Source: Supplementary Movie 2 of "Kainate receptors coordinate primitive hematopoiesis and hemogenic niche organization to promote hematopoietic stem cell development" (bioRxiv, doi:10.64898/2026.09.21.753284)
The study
The authors work in zebrafish embryos and reduce kainate receptors (glutamate-gated ion channels) with morpholinos, CRISPR or inhibitors, and test what these receptors do in early blood development, including the formation of hematopoietic stem and progenitor cells (HSPCs) from the endothelium of the dorsal aorta.

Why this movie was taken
It is one of three matching films of the dorsal aorta region, from control embryos, grik1b morphants and grik5 morphants. The frames carry no genotype label; from the order in the caption this one is probably the grik1b morphant, but that is not certain. Live flk1:mCherry;runx1:eGFP embryo: endothelial cells are magenta (mCherry, pseudocolored) and runx1:eGFP, the HSPC reporter, is green. Single panel, merged maximum-intensity projection of 11 planes 5 µm apart, spinning-disk confocal, 20x objective, corrected for drift. Filming starts at 30 hours post-fertilization, one stack every 5 min for 10 h; the printed clock starts at 0:00:00. Scale bar 20 µm.

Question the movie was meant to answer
Over these 10 h, how many runx1:eGFP-positive cells are seen in the dorsal aorta region, where are they, and what do they do?

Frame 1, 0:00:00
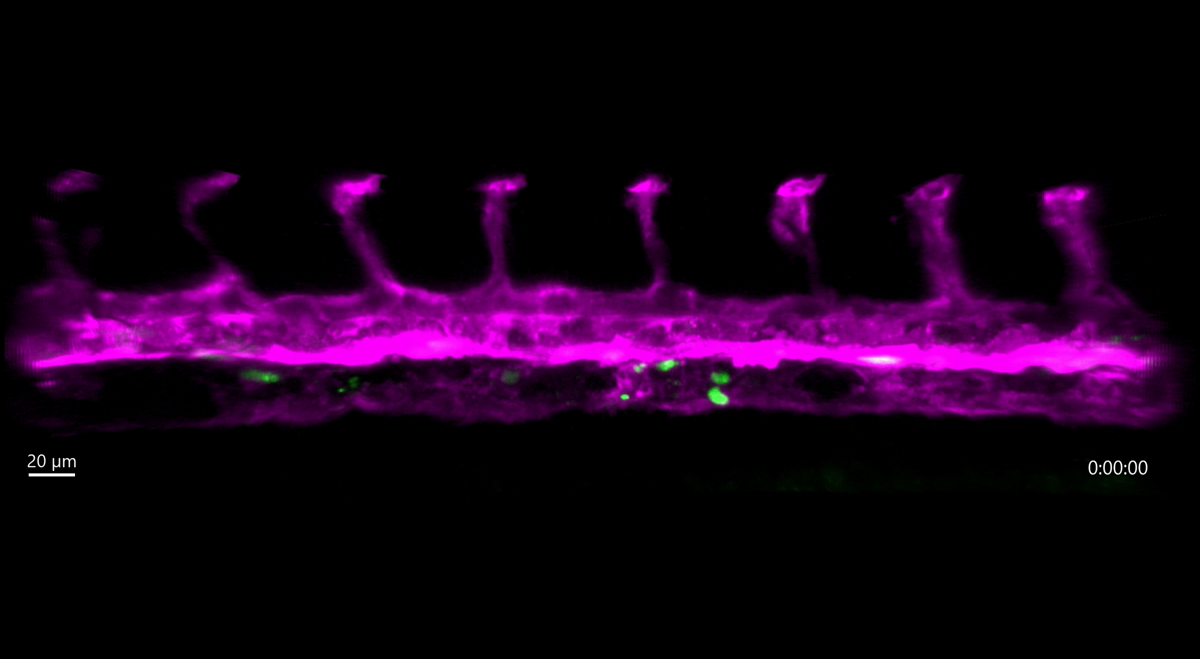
The endothelium of the trunk is the source of the embryo's definitive blood. Flk1:mCherry outlines the dorsal aorta, intersegmental vessels rising from its roof, and the axial vein beneath; the strongest band is probably the aortic floor together with the apposed vein roof. In zebrafish generally, Notch and other signals switch on runx1 in some floor cells, making them hemogenic. From roughly 30 hours onward these cells bend out into the sub-aortic space, round up and detach, and most enter the vein and travel to the caudal hematopoietic tissue. The experiment asks whether losing a kainate receptor subunit, probably Grik1b here, changes how many cells take this path.

At this early stage the vessels are already laid out, and hemogenic identity is sparse but not confined to one place. Runx1:eGFP fills one bright, flat floor cell near one end of the aorta. Toward the other end a second flat floor cell is dimmer, with a hazy eGFP patch just above it, and four or five fainter patches lie along the aortic wall and at its far end. So two cells are good hemogenic candidates and the rest are uncertain. The brightest eGFP lies below the floor, in about six compact bodies and smaller specks within the venous region. These could be emerged progenitors, but so early they may equally be primitive myeloid cells or, for the specks, cell fragments. No budding can be judged yet, and low eGFP alone cannot separate a defect from early timing.

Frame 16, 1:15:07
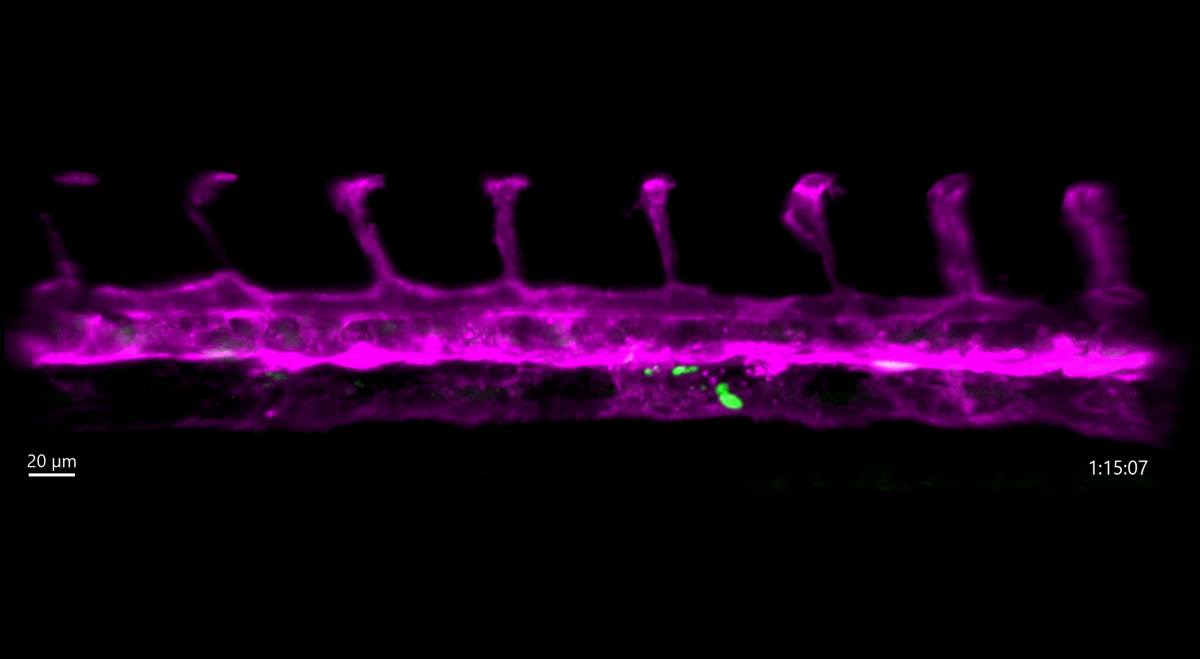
The blood stream itself changes most in this interval: from about 0:35 to 0:45, round runx1:eGFP cells begin to appear along the aortic lumen, in new positions in every stack, and three brief eGFP cells show in the vein at 0:35. Before this the lumen holds few. Flow may be starting, or resuming after mounting, or eGFP-carrying blood cells may only now be arriving; the movie does not say which. These passing cells are not hemogenic endothelium.

Hemogenic output stays low. Both floor candidates, the bright one and the dimmer one at the other end, remain flat, and neither rounds up or leaves the wall. One weak eGFP cell at the floor between them breaks into small pieces from about 0:40 to 0:50, more like fragmentation than emergence, and another dim wall patch fades.

Below the floor, the two brightest bodies draw together into one lobed mass that barely moves. Free cells in venous flow would be carried away between stacks, so these are probably attached to the vein wall or lodged beside it. Beneath the dimmer candidate, an eGFP cell moves about 35 µm along the vein in 45 minutes, a crawling pace, leaves specks behind, and is lost after 0:50. Non-eGFP endothelium on the floor becomes bumpier, which alone does not establish hematopoietic emergence.

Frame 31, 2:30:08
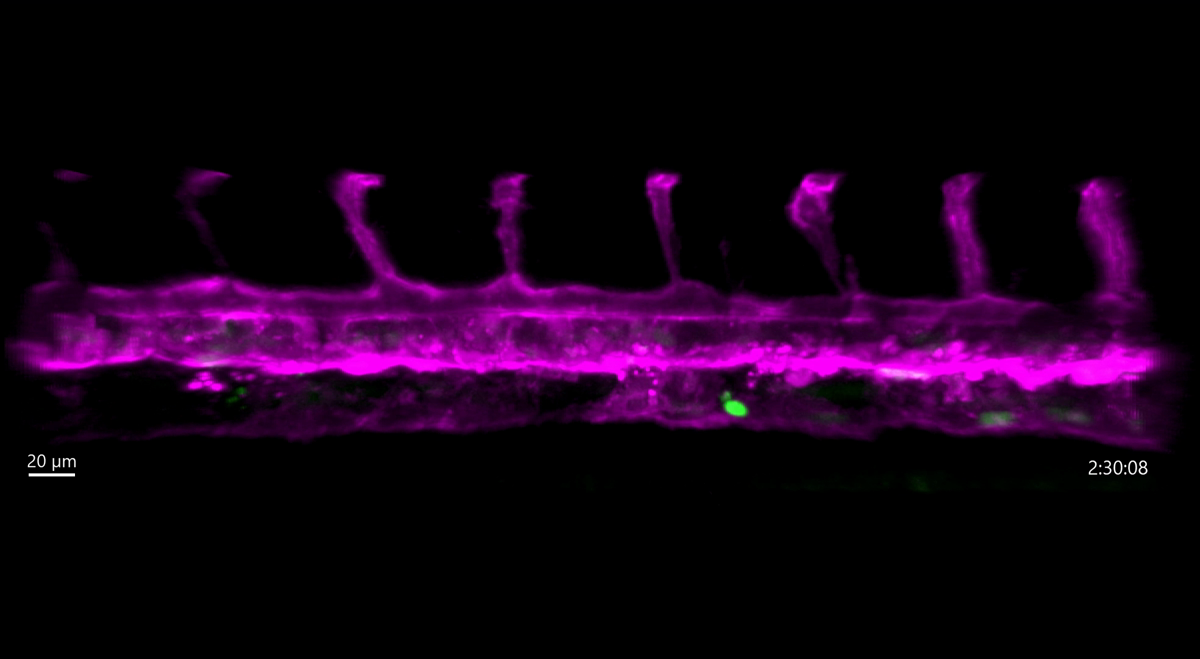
The aortic floor still releases no visible progenitors: the bright hemogenic candidate stays flat in the wall, although its eGFP looks briefly divided by a narrow gap at 2:20, and the dimmer floor cell at the other end persists in place. Beneath the floor, one elongated eGFP-positive body rounds up over about 25 minutes, sinks a little into the venous region, looks hollow at 2:05, is only a faint ghost by 2:10, and is then gone. Fading in place favors death or engulfment over departure in the flow, though neither is shown. A small compact body beside it is lost by 2:30. Their large neighbor stays put, while a new cluster of mCherry-bright bodies lies beside eGFP specks farther along, probably endothelial debris or a phagocyte's cargo.

Round eGFP cells keep changing place from stack to stack within the aorta, and a few show briefly in the vein at 2:00 and 2:30, so these are circulating cells rather than residents.

Meanwhile a thin mCherry-positive process appears beside an intersegmental vessel, probably a secondary venous sprout, suggesting that vessel growth continues.

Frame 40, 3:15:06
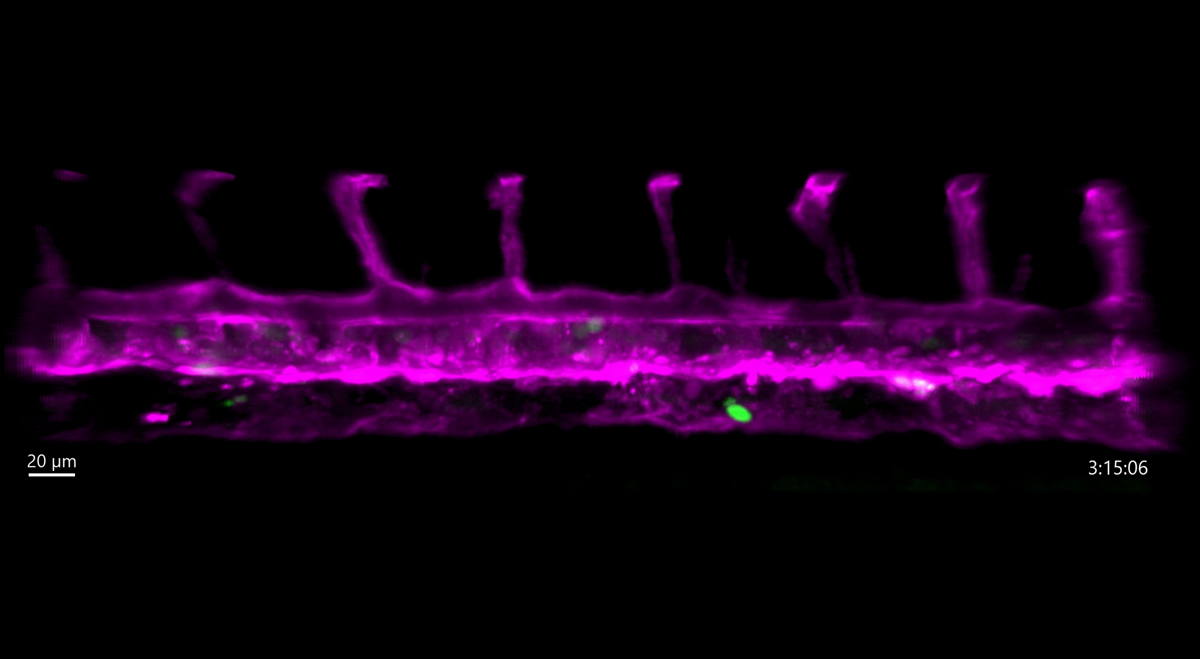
The bright hemogenic candidate in the aortic floor now begins to change shape, as expected of early endothelial-to-hematopoietic transition. From about 2:45 the flat eGFP/mCherry-positive cell shortens from roughly 20 to 16 µm, thickens and bulges toward the sub-aortic space, reaching its most compact form near 3:00. By 3:10 it shows two nearly equal lobes, and at 3:15 the lobe farther along broadens and becomes uneven on its lower side. In other zebrafish work actomyosin drives such contraction, and hemogenic cells can divide while they emerge (PMC6105311). Rounding followed by two equal lobes would fit a division, but two neighbors pressed together, already hinted at by an earlier gap in the eGFP, remain possible. Nothing has detached. A neighboring eGFP-negative bulge shows that shape alone does not identify a progenitor.

The dimmer floor cell toward the other end stays flat and in place. The bright eGFP body in the venous region also stays put, while the mCherry-bright cluster compacts and moves away from the eGFP specks and the floor, which favors a phagocyte carrying debris. Round eGFP cells continue to pass along the aorta. More thin sprouts flank the intersegmental vessels, so vessel growth continues while hemogenic output remains sparse.

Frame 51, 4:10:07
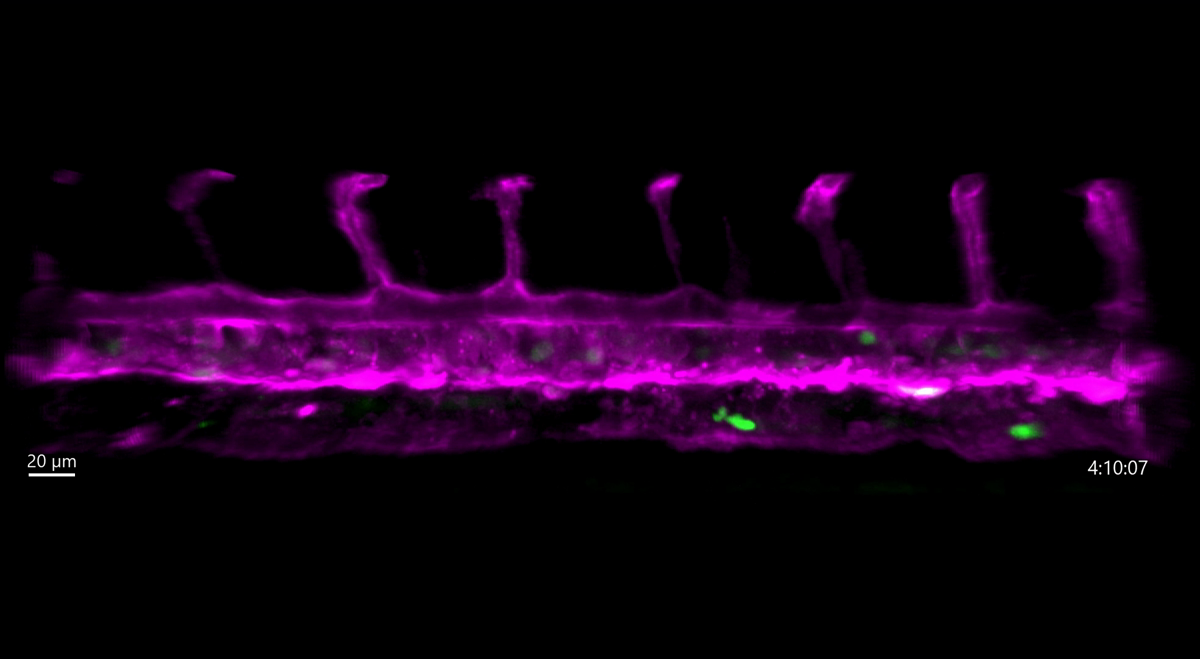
The main hemogenic candidate stays in the aortic floor as a lengthened, strongly eGFP/mCherry-positive crescent. Its uneven outline smooths over about 20 minutes, yet two parts remain distinguishable: a slender, dimmer one at one end and a thicker, brighter one that bows toward the sub-aortic space. This persists from about 3:40 and fits two adjoining cells, perhaps daughters of a division, at least as well as one bending cell. No detachment is visible. Slowness alone is not abnormal: in other zebrafish work, a flat hemogenic cell took on average 6.5 hours to become cup-shaped (PMC6105311).

A second bright eGFP cell appears in the venous region farther toward that end, absent ten minutes earlier. With no budding seen, it more likely arrived by flow or migration than from this floor cell. The resident eGFP cell stretches and gains small lobes at one end, either protrusions or shed fragments. The dimmer floor cell toward the other end is unchanged, and round eGFP cells within the aorta keep changing place, consistent with circulation.

The mCherry-bright cluster, if it is the same one, travels roughly 60 µm along the vein, compatible with a crawling, debris-laden phagocyte. Some short sprouts have faded, so vessel growth is not uniform.

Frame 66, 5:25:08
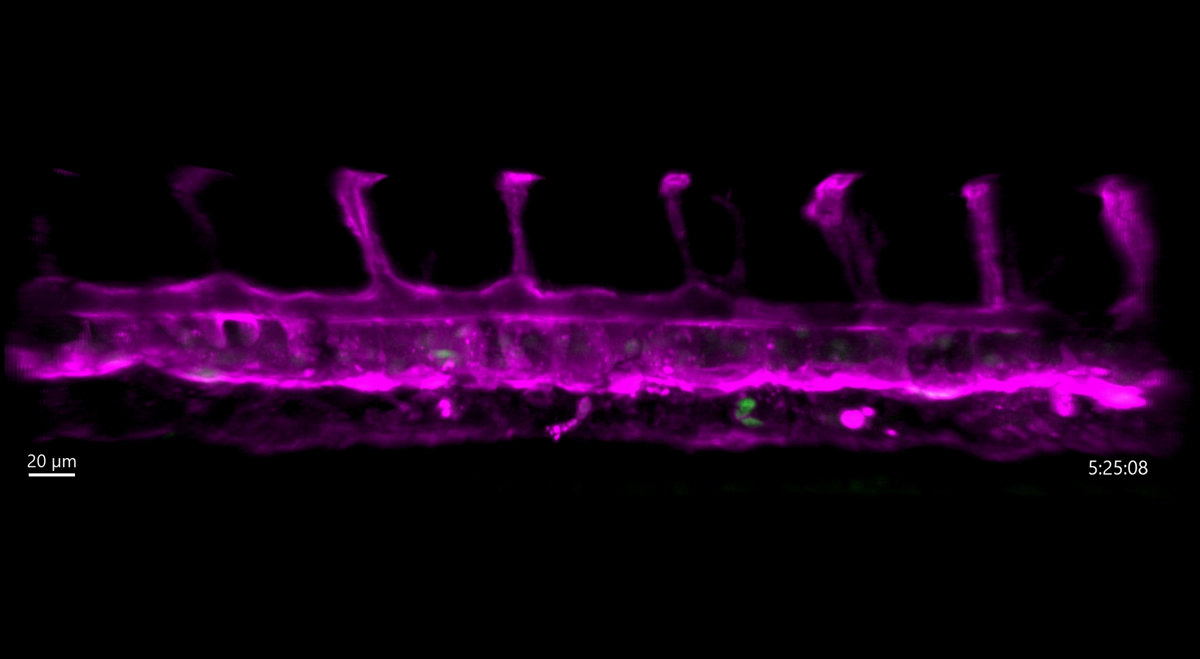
The main hemogenic candidate does not complete a visible emergence. The crescent in the aortic floor holds for about 15 minutes, its eGFP concentrates at the end farther from the slender part by 4:30, and by 5:15 its total eGFP has fallen to roughly a third, leaving a thin, pale stretch still in the wall. The bend may have relaxed, or the cell may have slipped between the focal planes, which are 5 µm apart, so dimming is weak evidence of reporter loss. No released cell is caught.

Beyond this candidate, at the edge of the filmed region, a small eGFP signal grows within a thick, very mCherry-bright part of the floor, a possible new hemogenic cell. The dimmer candidate at the other end stays flat.

An mCherry-bright, eGFP-negative body bulges beneath the floor nearby at 4:55, then lies lower and rounds up by 5:05, with small satellites soon beside it. It could be an extruded or dying endothelial cell, or a loaded phagocyte; without eGFP it is not a clear HSPC. Another irregular mCherry-bright body with a trailing process changes place along the vein, favoring a crawling phagocyte.

The resident eGFP cell splits into dimmer lobes, more suggestive of breakup than clean division. The second venous eGFP cell is gone within 5 minutes, consistent with transit.

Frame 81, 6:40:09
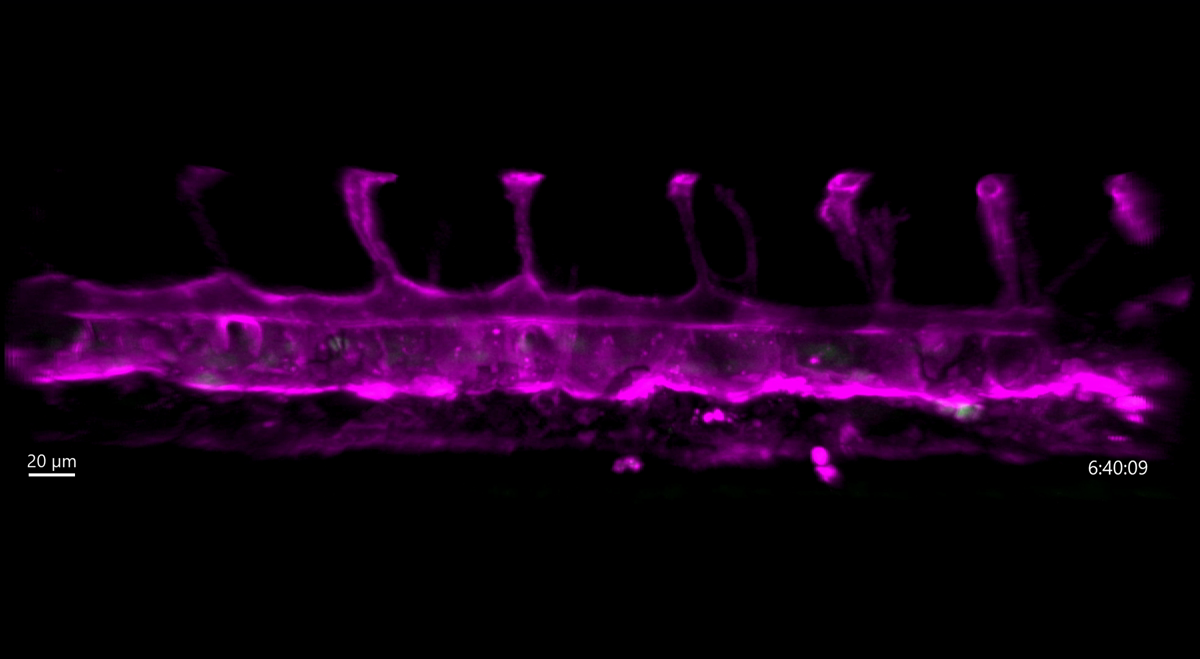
The main hemogenic candidate now resolves into two parts, and one of them rounds up beneath the aortic floor. From 5:45 a slender eGFP-positive piece stays flat in the wall while its partner becomes lobed, lies several micrometers farther along at 5:50 to 5:55, then draws back and by 6:05 forms a ball about 10 µm across on the underside, beside the slender piece. It stays there, dimmer and less regular by 6:40. A lobed, shifting outline followed by rounding fits a hemogenic cell, perhaps one of two sisters, reaching the sub-aortic side of the wall. It still lies close against the floor, so this is not a clear release, and a dying cell could look similar.

At the edge of the filmed region, the weakly eGFP-positive, very mCherry-bright cell also changes: by 6:10 to 6:15 a thin dark line separates it from most of the floor band, leaving a ball just below. The dimmer candidate at the other end stays flat.

The resident eGFP cell in the venous region is lost. Its lobes shrink to one small body, then fragments, then a speck, and almost nothing by 6:30, favoring death and clearance over division or departure. mCherry-bright bodies stretch, round up and move to or past the lower vein margin, more like crawling, debris-laden phagocytes than cells carried by flow; engulfment is not shown.

Round eGFP cells crowd the aorta and change in every stack, as circulating cells do. Some intersegmental sprouts lengthen or branch.

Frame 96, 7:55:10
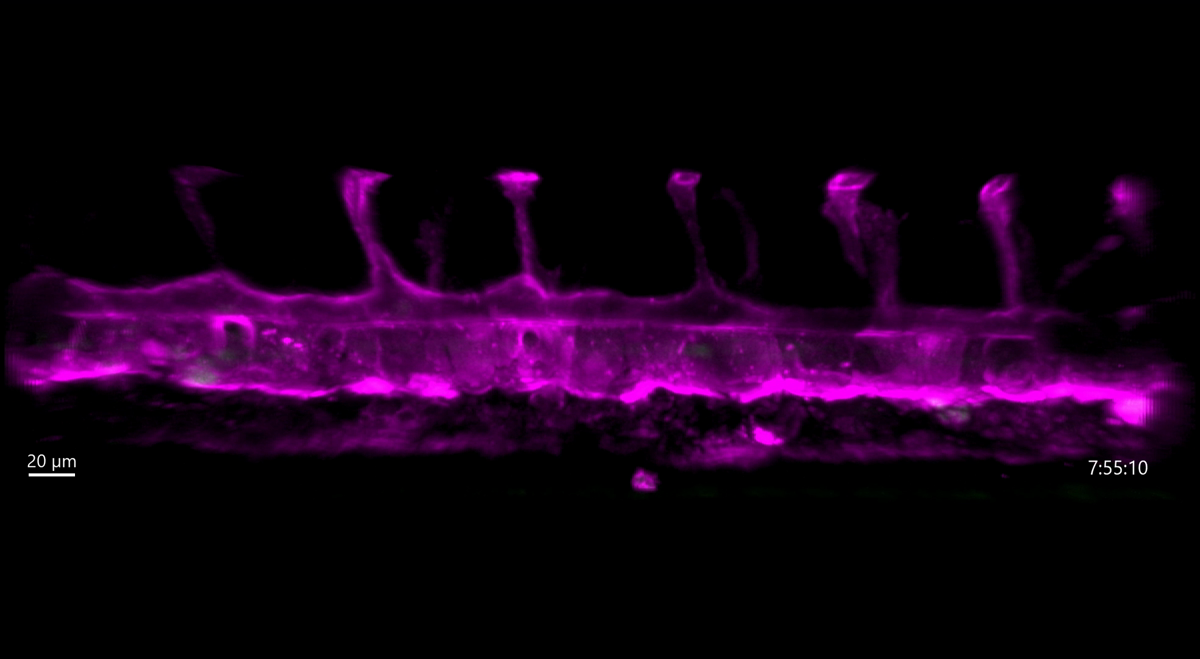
The rounded eGFP-positive cell of the main candidate stays beneath the aortic floor rather than flattening back into it. It holds as a ball until about 7:20, then becomes lobed and dims by 7:55, while the slender eGFP piece beside it remains in the wall and brightens a little. Two separate cells explain this better than one cell bulging and relaxing. Lobing could be blebbing, which emerging cells show in other zebrafish work (PMC6105311), early breakup, or a shift between focal planes.

The edge cell, mCherry-bright and weakly eGFP-positive, also stays rounded just under the floor. Toward the other end, the dimmer candidate begins to thicken from about 7:40, without budding. Cells in the aorta appear as streaks along the vessel at 7:35 and 7:40, direct evidence of flow, and a compact eGFP cell seen at 7:25 is gone from its place soon after.

Beneath the floor, an eGFP-negative cluster of mCherry-bright bodies moves along, turns back, strings out like beads at 7:30 and regroups within 10 minutes. Such coordinated movement strengthens the case for debris carried by a crawling phagocyte. A smaller body travels to a nearly stationary one at the vein's lower margin; by 7:40 only one is distinguishable, so engulfment, merging or overlap could explain it. The stationary body carries weak eGFP, perhaps ingested cell material, so an HSPC origin cannot be excluded for it.

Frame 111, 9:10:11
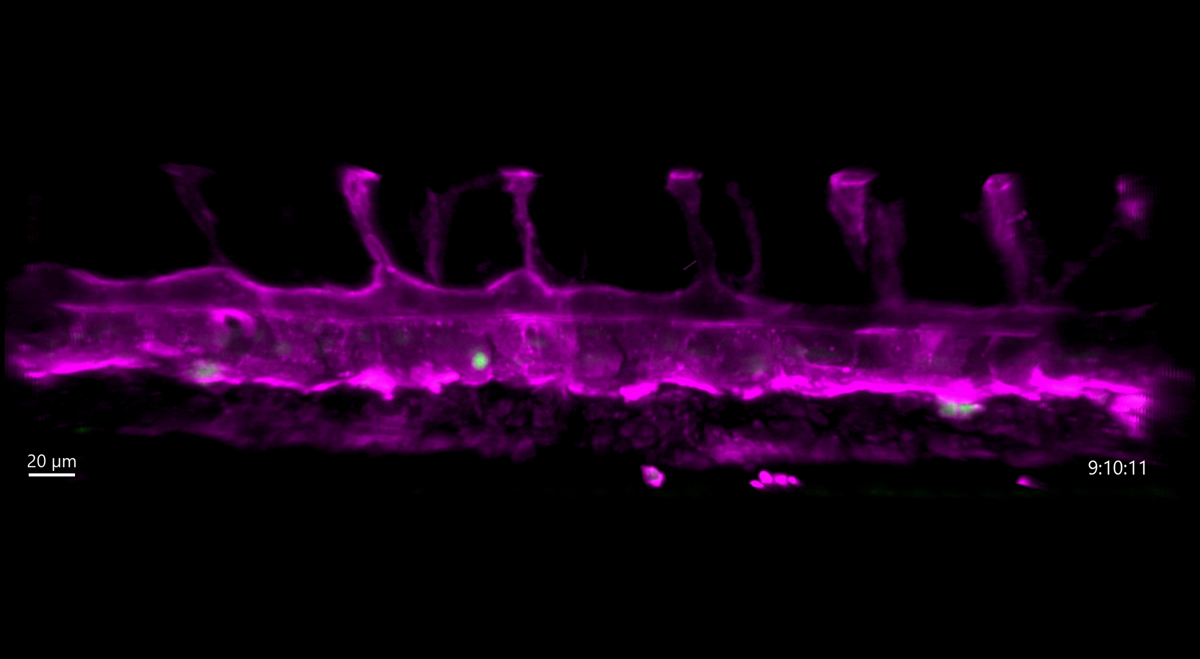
Both ends of the aortic floor now show rounding hemogenic candidates. In the main one, the lobed eGFP-positive cell under the floor brightens into a ball again by 8:25, and the slender piece in the wall shortens and moves against it, so that from 8:45 the two form one thick wedge on the underside, still attached at 9:10. Convergence of two cells explains the wedge without needing one cell to bulge and flatten repeatedly. Contraction, which oscillates over about 40 minutes in other zebrafish work (PMC6105311), may drive it.

Toward the other end, the dimmer candidate changes from a flat spindle to a compact, round cell from about 8:15, a clear shape change, though without detachment. A third, fainter eGFP patch in the floor nearby also persists. The edge cell stays under the floor; its eGFP is stronger at 8:50 to 9:05 and by 9:05 to 9:10 an mCherry-bright process hangs down from it.

One compact, round eGFP cell appears within the aorta at 9:10, absent just before. With no bulging precursor nearby, it more likely arrived by circulation; whether it stays is unknown.

The eGFP-negative mCherry cluster approaches the floor, reverses within 10 minutes, then crosses the vein's lower margin by 9:00 and strings out like beads. This again fits a crawling phagocyte with endothelial debris. Above, a sprout between two intersegmental vessels lengthens and arches toward its neighbor, perhaps connecting.

